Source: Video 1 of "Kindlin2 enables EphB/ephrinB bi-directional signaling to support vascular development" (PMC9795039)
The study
The authors ask whether kindlin2, an intracellular protein known for its role in integrin activation, works with the cytoplasmic tail of the membrane ligand ephrinB2, and whether this matters for signalling between cells and for blood vessel development. In zebrafish they compare embryos injected with normal ephrinb2a mRNA, embryos injected with a mutant form (4A, four tail residues changed to alanine) and uninjected embryos.

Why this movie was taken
It shows one living embryo at 30 hours post-fertilisation, injected with normal (wild-type) ephrinb2a mRNA; the methods give 500 pg per embryo at the one-cell stage. The view looks like transmitted light, single panel, with no fluorescent marker visible. Lines were drawn on by the authors: red outlines the lumen of the artery (dorsal aorta), blue the lumen of the vein. The arrow marks red blood cells in the aorta. Frame interval, playback speed and scale are not given.

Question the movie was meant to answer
How, if at all, do blood cells move in the outlined vessels of an embryo given extra ephrinb2a?

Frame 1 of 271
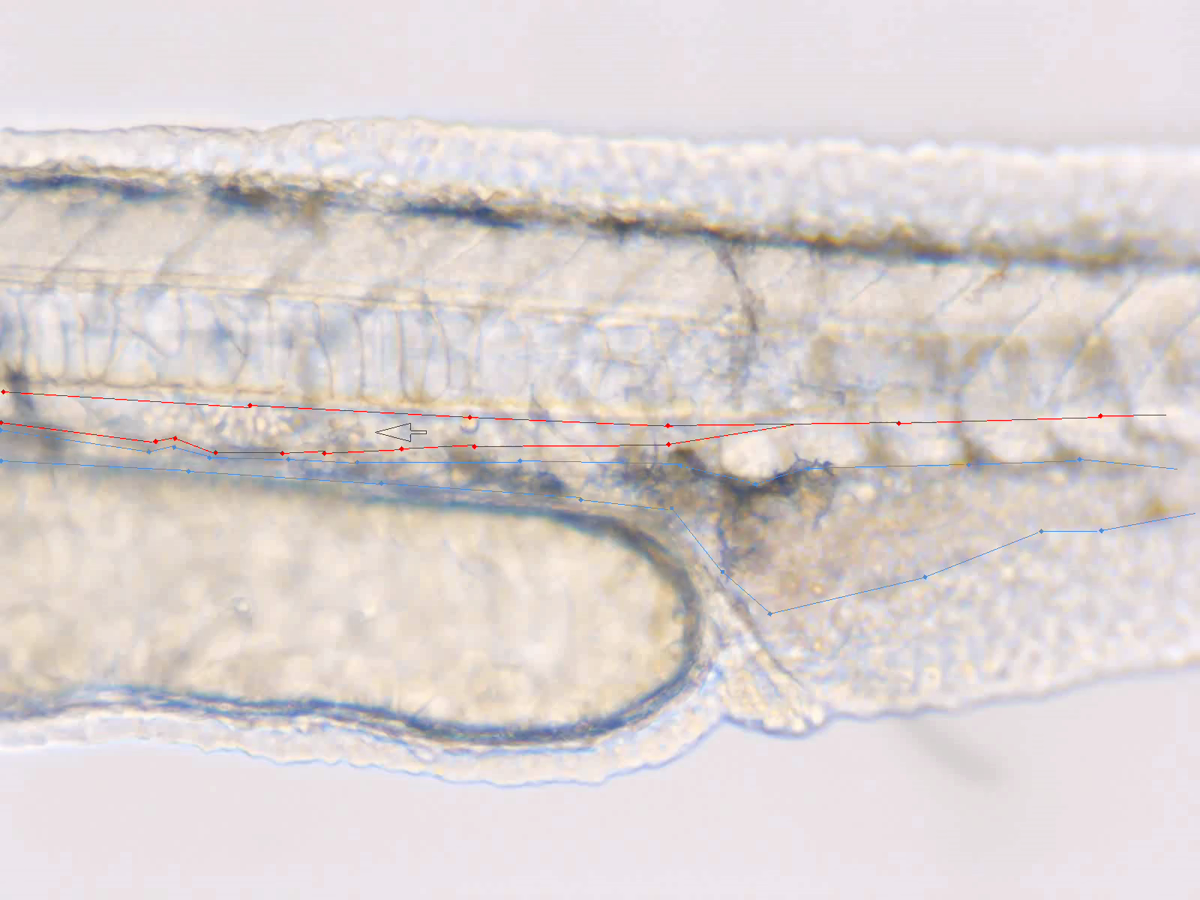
This is the trunk-tail junction of a 30-hour zebrafish embryo, where the aorta should carry blood from the heart into the tail and the vein should return it. The head lies beyond the yolk extension, whose blunt end marks the cloaca. The vacuolated notochord sits between the muscle segments, with the dorsal aorta beneath it and the vein below that. In other work, circulation has normally begun by this age; arterial endothelium expresses ephrinB2a and venous endothelium its receptor EphB4a, and their signalling helps sort shared precursor cells into two vessels. Extra ephrinb2a mRNA, delivered at the one-cell stage, probably spreads the ligand beyond arterial cells and could disturb that sorting.

In this embryo, both vessels have formed, but the aorta looks abnormal: its outlined lumen tapers to a point just behind the yolk extension, and only a single line continues into the tail. Rounded blood cells sit in the open part near the arrow. The vein's outline widens sharply behind the cloaca, and the tan, granular material inside may be pooled blood cells. An aorta closed there would block the normal route into the tail, although the outlines are the authors' interpretation. One still frame cannot show whether the cells are flowing, oscillating with the heartbeat or stationary.

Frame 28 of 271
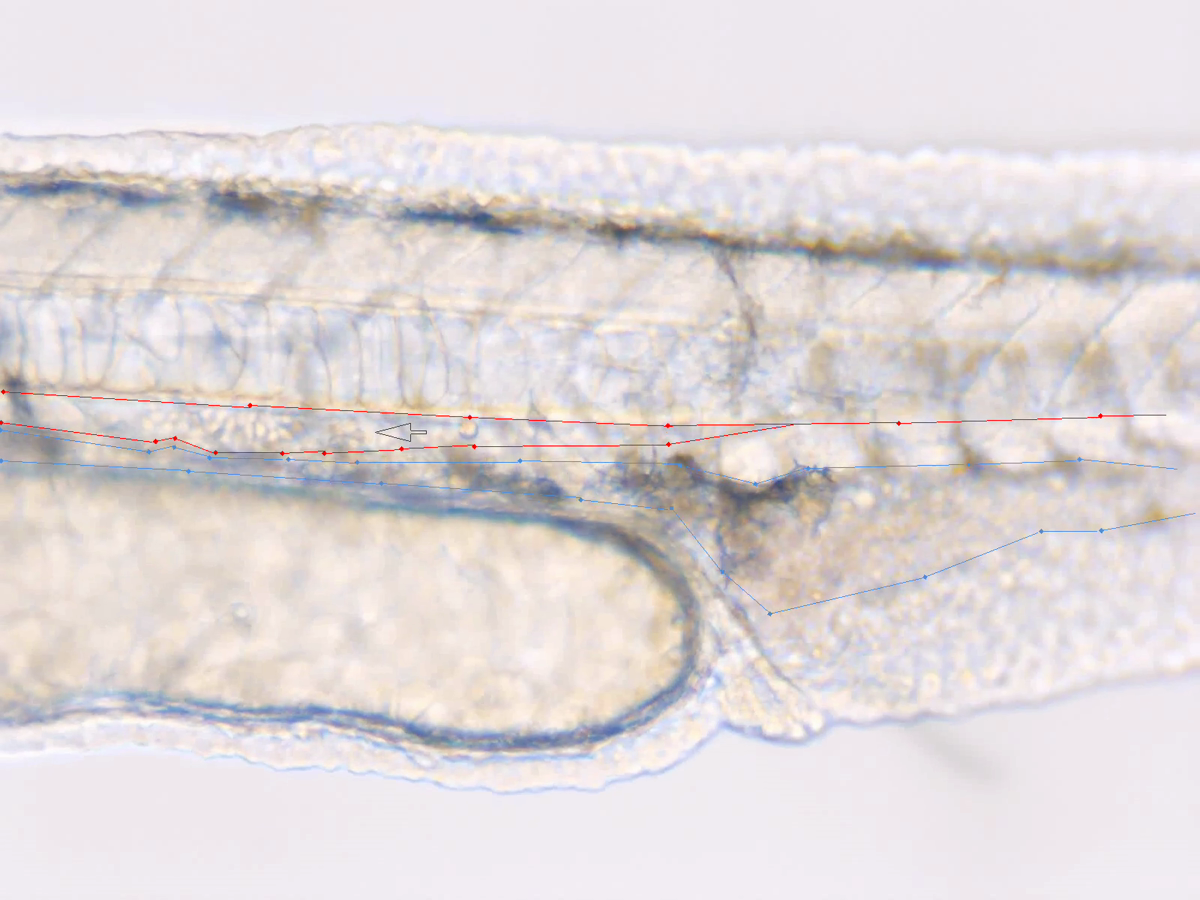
The aorta's blood cells rock in place without travelling, so a pulse reaches them but no through-flow follows. Measured against the notochord, the cluster ahead of the arrow slides tailward, returns headward and repeats, reaching its tailmost position near frames 6 and 19. The swing is small, about a sixth of the width of the single round cell tailward of the arrow. Each push is quick and each return slower, as expected when a heartbeat drives a column that then recoils. In other zebrafish, normal flow also surges and slows with each beat (PMC2664803), but its cells are carried onward.

This fits the suspected closure behind the yolk extension: cells in a dead end would be pushed in a little and fall back. A feeble heart or an earlier outlet could also leave cells rocking, and the heart is out of view. The trunk trembles as a whole as well, but the notochord and muscle share that movement and do not share the rocking.

In the widened vein, the granular mass shows neither travel nor matching rocking. The tapered outline is a fixed drawing and cannot report the wall's movement.

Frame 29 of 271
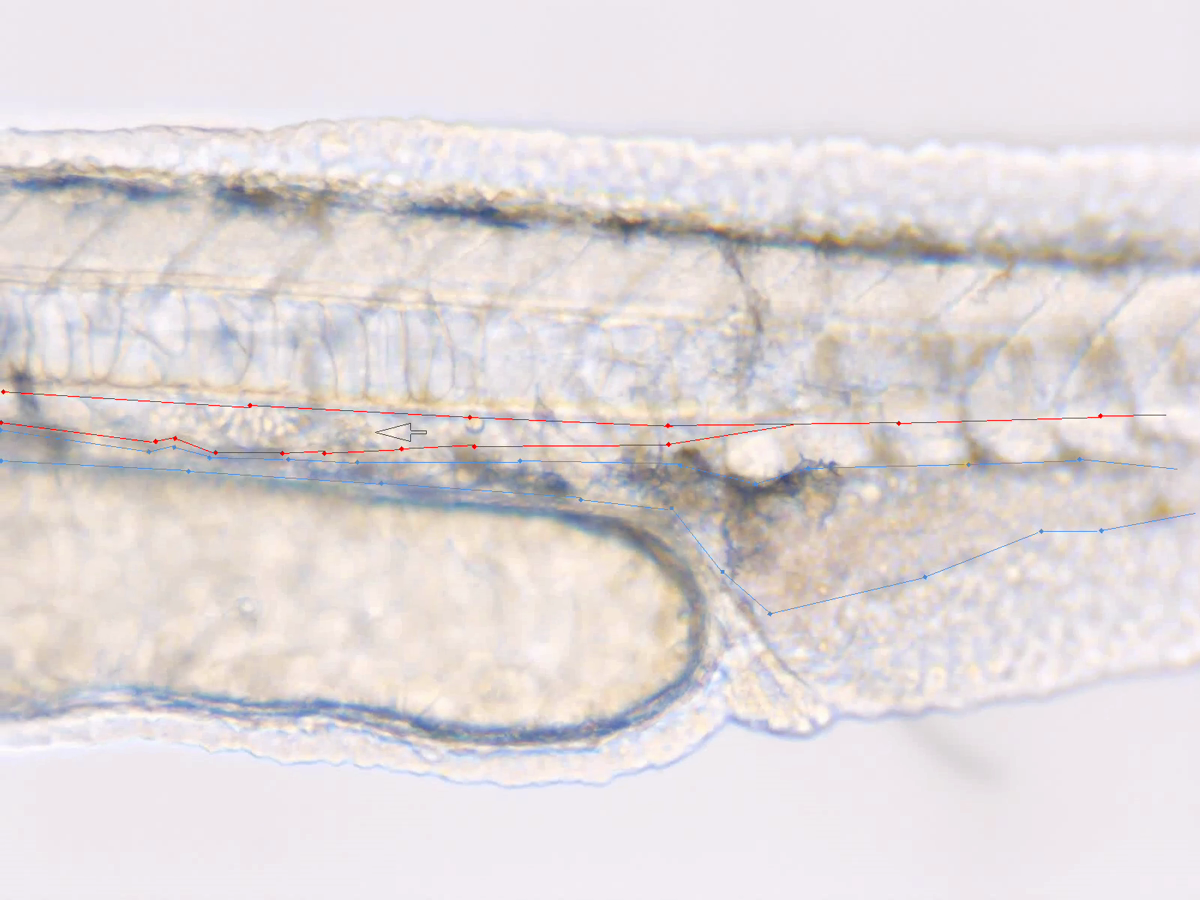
The heartbeat is pushing the aorta's cluster tailward in this single step. The whole embryo also jolts tailward and toward its back, but the cluster moves slightly farther than the notochord and yolk extension do, by a small fraction of a cell's width. Only that extra movement belongs to the blood; most of the apparent displacement is the body carrying its cells. The single round cell behind the arrow moves almost entirely with the body.

The trunk shifts without bending, and similar smaller jolts have come before, so vibration of the stage or mount is more likely than a muscle twitch. The authors' outlines do not follow the jolt, so the round cell now touches the upper aortic line without having crossed the wall. One step shows part of a push, not flow.

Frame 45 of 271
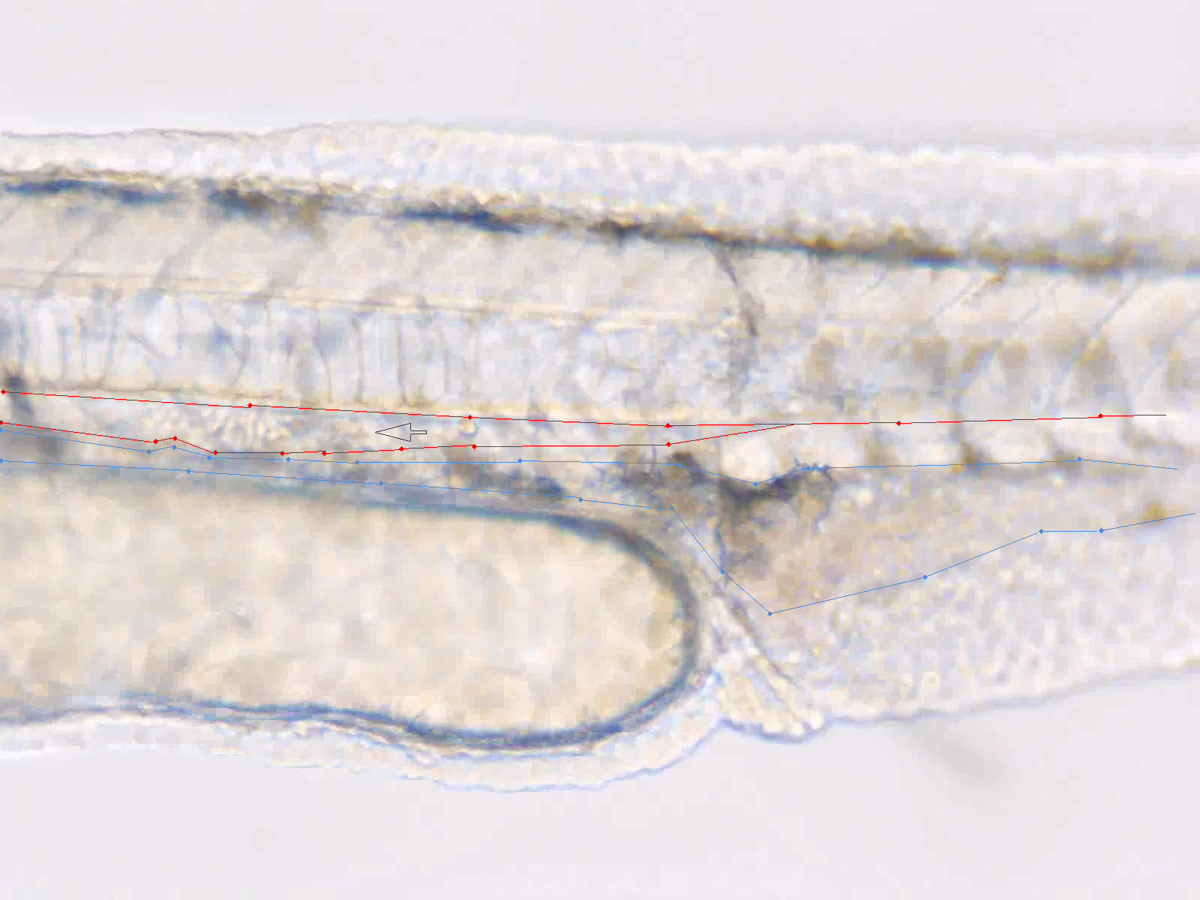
The aorta's cluster completes one push and makes another, again ending with no ground gained. It is tailmost near frames 30 and 42 and headmost near frame 38, so each cycle lasts about 12 frames. The regular return to the same place means the cells are being driven by beats and held from moving on. A stopped heart would not do this, so the heart is probably beating, with its output blocked, diverted or too weak for through-flow.

The trunk's own trembling is faster, repeating about every 3 frames, and all tissues share it. It is therefore not the heartbeat shaking the body; vibration of the mount or stage is more likely, and the embryo is not simply settling back after one jolt.

In the widened vein, the granular mass and the rounded cells near the melanophore show no drainage toward the head and no rocking at the cluster's rhythm.

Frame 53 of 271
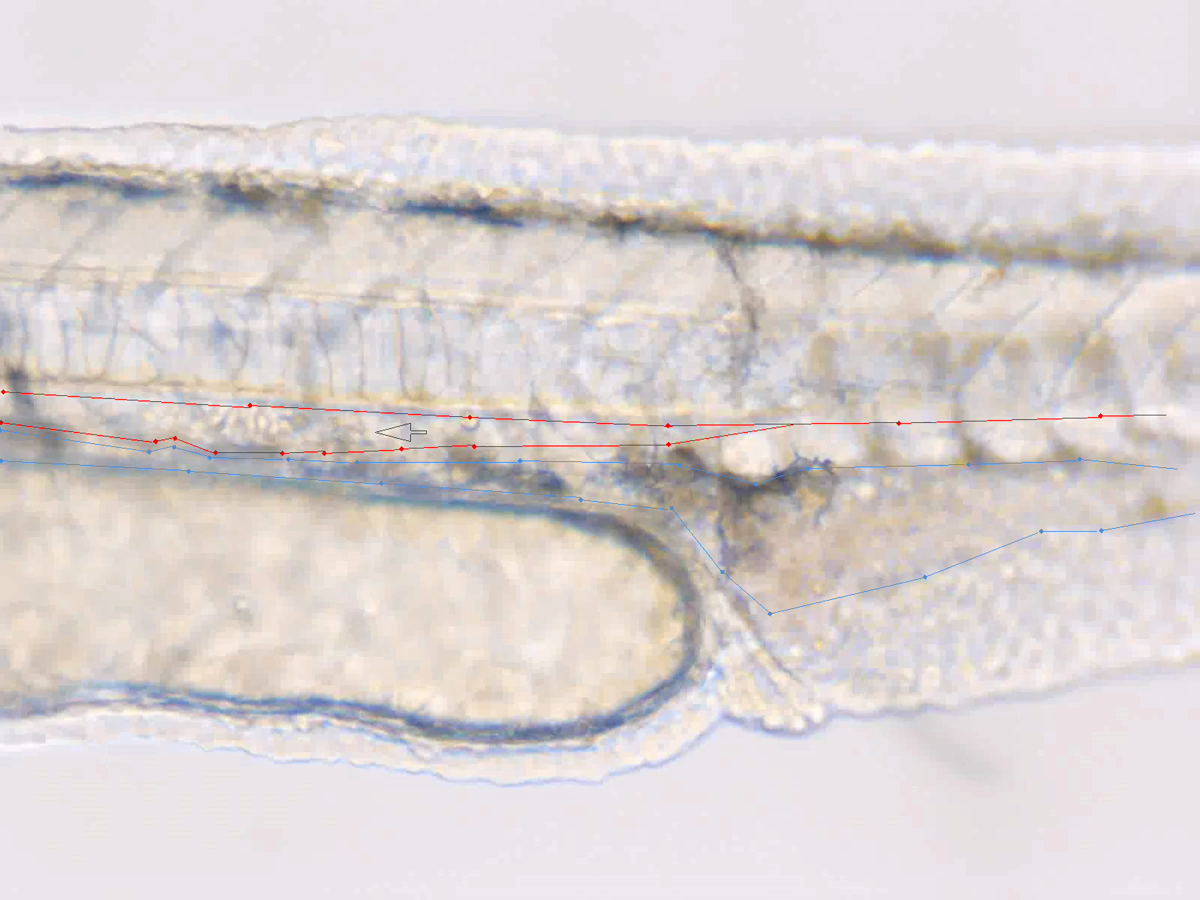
The pulse moves the aorta's cells very unequally. The cluster ahead of the arrow swings back to its headmost position near frames 49–51 and is already moving tailward again by frame 53. The single round cell farther tailward barely trembles along the vessel and makes no headway.

That contrast is informative because the round cell is not visibly packed among neighbours. It is probably stuck to the endothelium, or it lies nearer the closed end where the plasma hardly moves. Both fit a pulse that fades before it can carry cells onward, although the movie does not show which is right.

The whole embryo jolts toward its back late in the interval, carrying yolk extension, pigment stripe and cells together. This adds no movement along the aorta. In the widened vein, the granular mass neither empties nor fills.

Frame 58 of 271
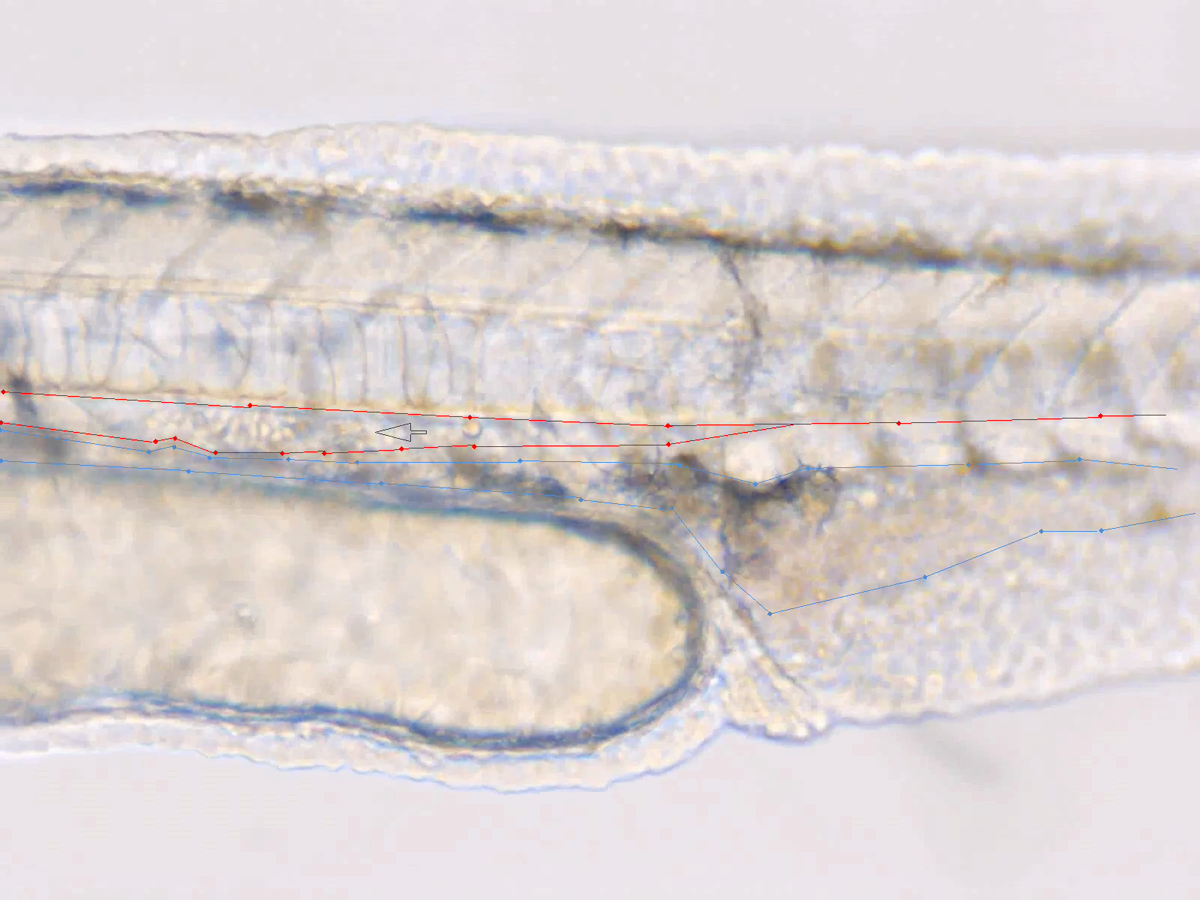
The aorta's cluster reaches the tailward limit of another beat near frame 55 and has begun falling back by frame 58. This short interval shows the reversal: after the push the cells are not passed on but slide back toward the head, as a column would if it could not drain tailward. The single round cell behind the arrow stays almost fixed.

The whole embryo moves toward the belly in jolts over the same frames, and yolk extension, dorsal pigment stripe and notochord move with it. The round cell sits clear of the upper aortic line only because that line is fixed; it has not detached from the wall. The widened vein's granular contents do not follow the beat and do not drain. A blocked aorta, an earlier outlet and weak pumping all remain possible.

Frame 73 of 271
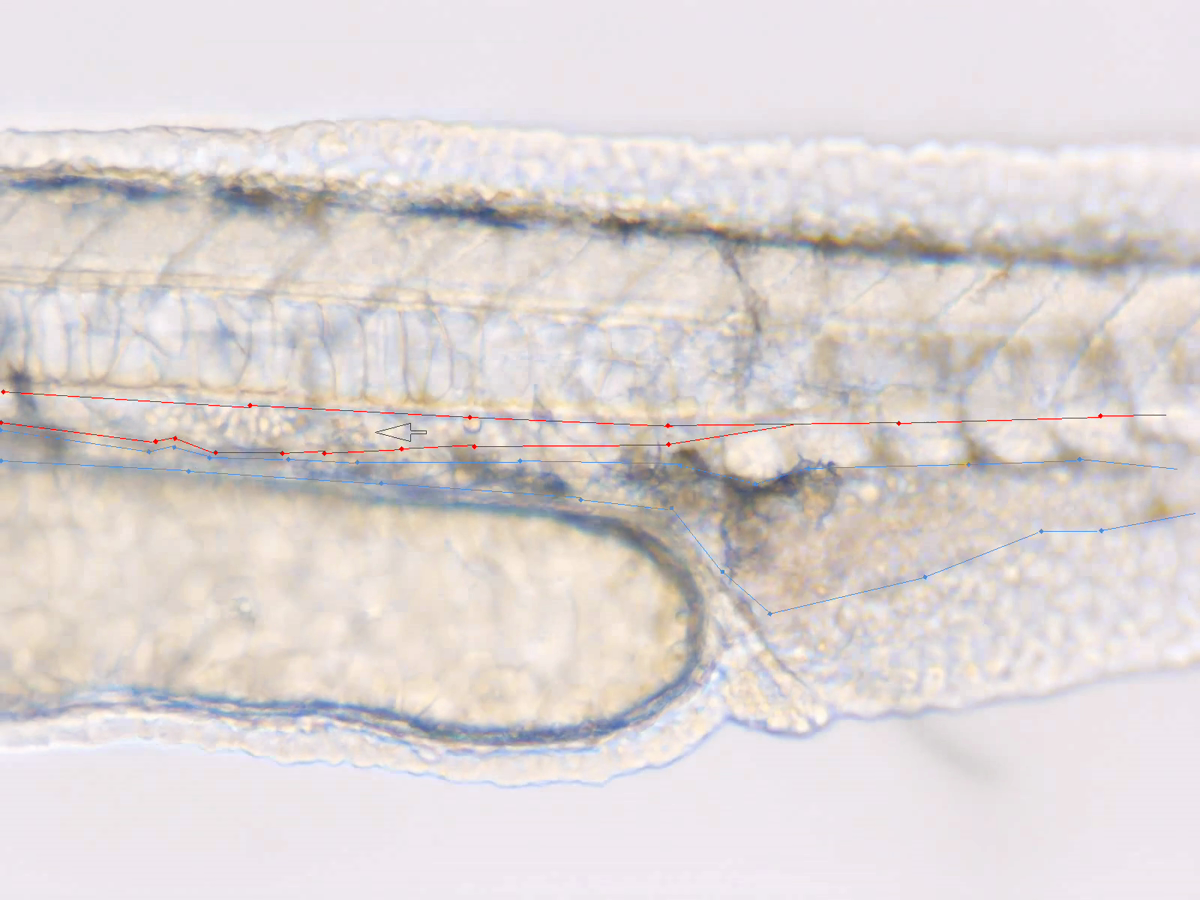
The aorta's cells go through another beat and return. The cluster is headmost near frame 62, tailmost near 67 and back headward by 73. Cells nearer the head, more tightly packed, rock in step with it but less than half as far, while the single round cell behind the arrow hardly moves. The column thus moves most at its loose tailward edge, perhaps because cells packed behind have less room to shift.

No blood cell crosses into the clear space between the aorta's tapered end and the vein, so the pulse does not become transport. The embryo's shift toward its back comes in jolts near the end of the interval, shared by all tissues, and is best explained by vibration rather than a twitch. The vein's granular mass neither drains nor fills.

Rocking with no onward passage fits a blocked aorta; a shunt nearer the head or a weak heartbeat could produce it too.

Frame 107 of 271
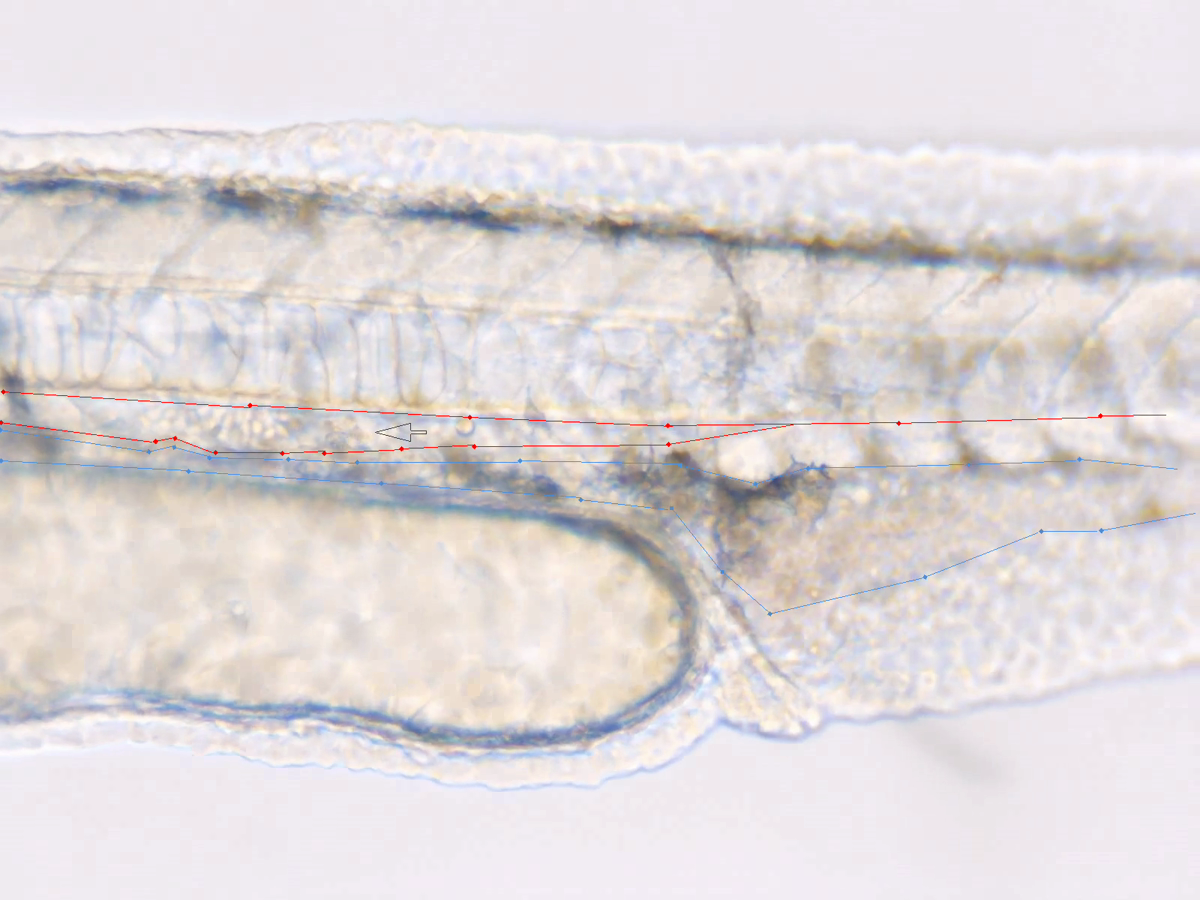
A steady heartbeat is rocking the blood trapped in the aorta. The cluster ahead of the arrow reaches its tailward limit near frames 77, 89 and 102 and falls back each time, with no progress along the vessel. Such even spacing is hard to explain by body movement, since the trunk trembles about four times as fast and the notochord does not share the cluster's swing.

The rocking shows that the pulse reaches this segment, so the heart is almost certainly beating and the aorta is probably continuous with it toward the head. What fails is passage onward. A closure near the taper would do this, and so could a crossing from artery to vein nearer the head, which would take the flow and leave cells beyond it only pulsing. Weak output is less favoured but not excluded, because the swing's size depends on how stiff and how closed the vessel is.

The single round cell behind the arrow barely moves, and the widened vein's granular mass shows neither drainage nor pulsing.

